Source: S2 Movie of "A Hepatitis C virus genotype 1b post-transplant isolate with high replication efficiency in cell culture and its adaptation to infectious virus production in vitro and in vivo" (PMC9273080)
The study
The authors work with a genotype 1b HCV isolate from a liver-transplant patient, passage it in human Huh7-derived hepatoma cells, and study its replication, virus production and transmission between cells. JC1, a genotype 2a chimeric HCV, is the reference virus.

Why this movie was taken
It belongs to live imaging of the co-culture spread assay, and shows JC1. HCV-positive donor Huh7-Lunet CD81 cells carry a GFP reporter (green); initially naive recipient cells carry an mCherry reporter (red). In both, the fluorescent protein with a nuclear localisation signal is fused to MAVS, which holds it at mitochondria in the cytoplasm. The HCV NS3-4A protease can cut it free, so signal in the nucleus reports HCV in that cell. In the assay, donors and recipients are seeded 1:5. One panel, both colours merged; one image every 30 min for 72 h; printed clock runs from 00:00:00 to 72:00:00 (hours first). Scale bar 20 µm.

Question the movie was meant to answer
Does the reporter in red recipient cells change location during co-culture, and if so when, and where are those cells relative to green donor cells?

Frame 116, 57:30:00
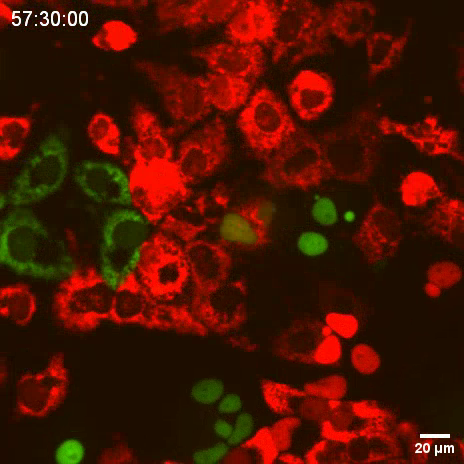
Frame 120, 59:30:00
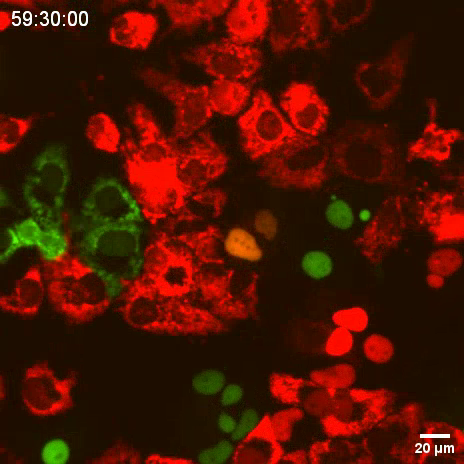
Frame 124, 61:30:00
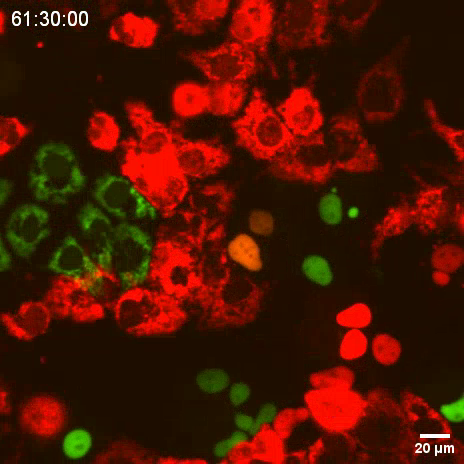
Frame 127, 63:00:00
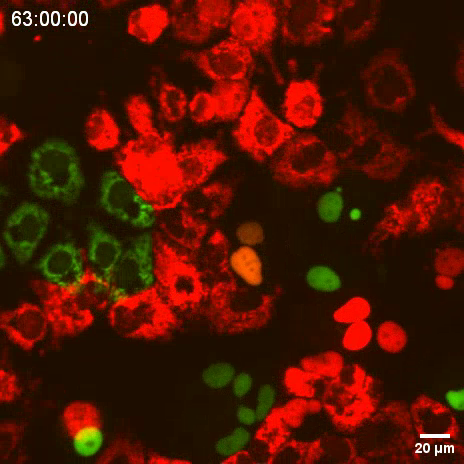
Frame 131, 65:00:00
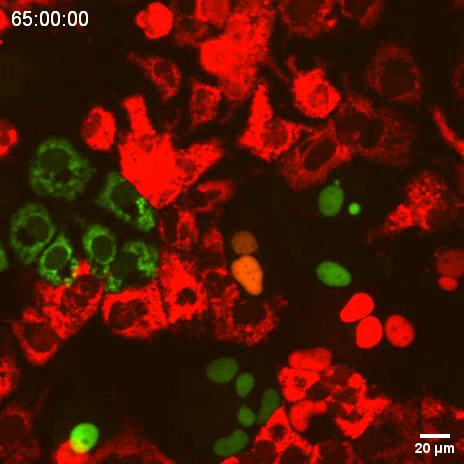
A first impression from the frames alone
Probable donor-recipient fusion gives a cell with two nuclei that both carry both reporters. Seen: about 2-3 h after the bright donors divide, one daughter nucleus loses its GFP within about 30 min. A larger nucleus about 45 µm away, apparently a recipient's, gains GFP, and the mitochondrial mCherry beside it disappears by about 59 h. Two adjacent nuclei then keep the same mixed signal to 72 h. Established: NS3-4A cuts the MAVS reporter. Inference: a shared cytoplasm would let existing donor protease cut recipient MAVS within hours, with no virion entry. This would be a direct route for viral RNA and replication complexes into a new cell, and a false-positive route in the spread assay. It follows a mitosis closely, so re-spreading may favour membrane merger.

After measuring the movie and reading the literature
An infected cell apparently fuses with its neighbour
In one event, an infected green cell that had divided about two and a half hours earlier lost its green label within half an hour while a nearby red cell gained almost the same amount, leaving two adjacent nuclei with both labels in the same ratio, as expected if the two cells had fused.

The tests that would settle this (membrane dye, z-stack, protease inhibitor, uninfected donors) are not in the data, and the event is seen once in five movies. What follows is one well-measured case.

In this assay green infected donors are mixed with red recipients, and nuclear red means that viral protease is active in a recipient. Two bright donors divide together at 53:00-54:00. At 56:00 one rounded daughter holds about 70.9k units of GFP. At 56:30 its spot is empty and the nucleus of a red cell about 40 µm away, whose cytoplasm had just reached the donor's halo, is green. The recipient region goes from 6.9k to 64k, then 71k two hours later. At 57:00 a smaller nucleus emerges on the donor side. The green/red ratios start apart (1.15 and 0.52), become equal by about 61:30 and stay so to 72 h (0.33 and 0.31). The small nucleus remains dimmer, so it is the ratio that is shared, not the brightness.

Fusion explains this best: two nuclei filling from one pool. That the small nucleus is the donor's is inferred from its position.

The movie offers two useful comparisons. The sister daughter loses its GFP about an hour earlier, and that GFP is lost while the red cell under it stays unconverted. A later yellow nucleus is a red cell passing over a green one; they separate unchanged. In S5 a dying donor breaks into puncta, but its neighbours were already infected, so it is a weak control.

Protease handover is less secure. The recipient's mitochondrial red vanishes in 2-4 h, against about 5-8 h in one ordinary cell. However, the paper's own S7E stills show an ordinary recipient converting between about 18 and 22 h. Speed therefore does not prove it, and the recipient may have been infected earlier.

Cause is open. The sister's death and the abrupt emptying suggest a damaged post-mitotic cell, and hepatoma cells may fuse without any viral role. HCV E1E2 can fuse cells after an acid shift (PMC4848495), which nothing here tests. A link to mitosis rests on one event.

No second case appeared in 4 of 4 other movies. The paper prints the orange pair in S7A without comment, I found no mention of fusion in its text, and its classifier names no double-positive class. Low spread into CD81-low recipients (about 200 against 50,000) makes CD81-independent routes minor. The finding is real, probably fusion, and most likely a rare confounder.

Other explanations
1. Transient wide cytoplasmic bridge without permanent fusion (about 7%). For: would also move GFP and protease. Against: almost all GFP moves, and the second nucleus stays adjacent with matching ratio to 72 h. Not separable without a membrane label.
2. Engulfment or entosis of a dying donor (about 7%). For: the sister dies just before and the donor nucleus empties abruptly. Against: engulfed protein should stay in vesicles, while here it fills the recipient nucleus. The S5 dying donor fragments into puncta, but its neighbours were already infected, so this is a weak control.
3. Stacking in z (about 3%). For: it occurs elsewhere in this movie. Against: that overlap separates with colours intact; here both labels lie inside sharp nuclear outlines and the donor signal vanishes.
4. Lysis with uptake of released protein (about 3%). Against: in the one lysis seen beside this event, the GFP is lost and loads no neighbour.
5. Recipient already infected, fusing by chance as its own conversion began. This is not a rival to fusion but to protease handover, and is not excluded; its red was cytoplasmic until frame 114.
6. Saturation or bleed-through. Against: GFP peaks at 207 of 255 in these frames; bright-green nuclei show red of about 14-24 against 70-217 in the pair, and large-nucleus green stays at 67-73 while red rises from 156 to 217.

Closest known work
Nearest opened: PMC4848495 (passages). 293T cells expressing HCV E1E2 fuse with Huh7.5.1 cells and form syncytia after a low-pH shift. Same: HCV glycoproteins can fuse whole cells, target is a Huh7 line. Differs: overexpression and acid; no infected donor, no spread assay.
PMC2885024 (opened, passages): CD81-independent, glycoprotein-dependent HCV cell-to-cell transmission scored as EGFP and NS5A double-positive cells; discusses gap-junction dye transfer as a false positive. Same: confounders of co-culture. Differs: fixed cells and FACS; no donor-recipient fusion in the passages returned.
PMC3084199 (opening of abstract only): HCV completes replication in heterokaryons between human liver and non-permissive cells. Same: fused cells support HCV. Differs: heterokaryons are the experimental tool there.
PMC4690882 (opening of abstract only): small HIV-1 T-cell syncytia can transfer virus. Same kind of event for another virus.
PMC4022730 (opening of abstract only): HCV cell-cell transmission and drug resistance; fusion not mentioned in what was shown.
Left as new: one live record of apparent spontaneous infected-donor to recipient fusion inside an HCV spread assay. The search was limited to 8 queries of open papers.

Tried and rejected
Field-wide double-positive scan of all five movies: most hits are red bleed from bright-green nuclei or border overlap. Lower-left yellow cell, frames 125-132: stacking. Green uninfected island touching red cells, frames 112-145: mixed edges, no shared nuclei seen. Upper sister as main GFP source: rejected, since it was almost gone at frame 113 while the recipient was still dark. Conversion speed as proof of protease handover: dropped, because S7E shows an ordinary conversion of similar speed and only one of three automated tracks is reliable; the S5 'upper' track jumped and was not used. S5 dying donor as a lysis control: downgraded, because its neighbours were already infected. Mitosis as a cause: untestable with one event.

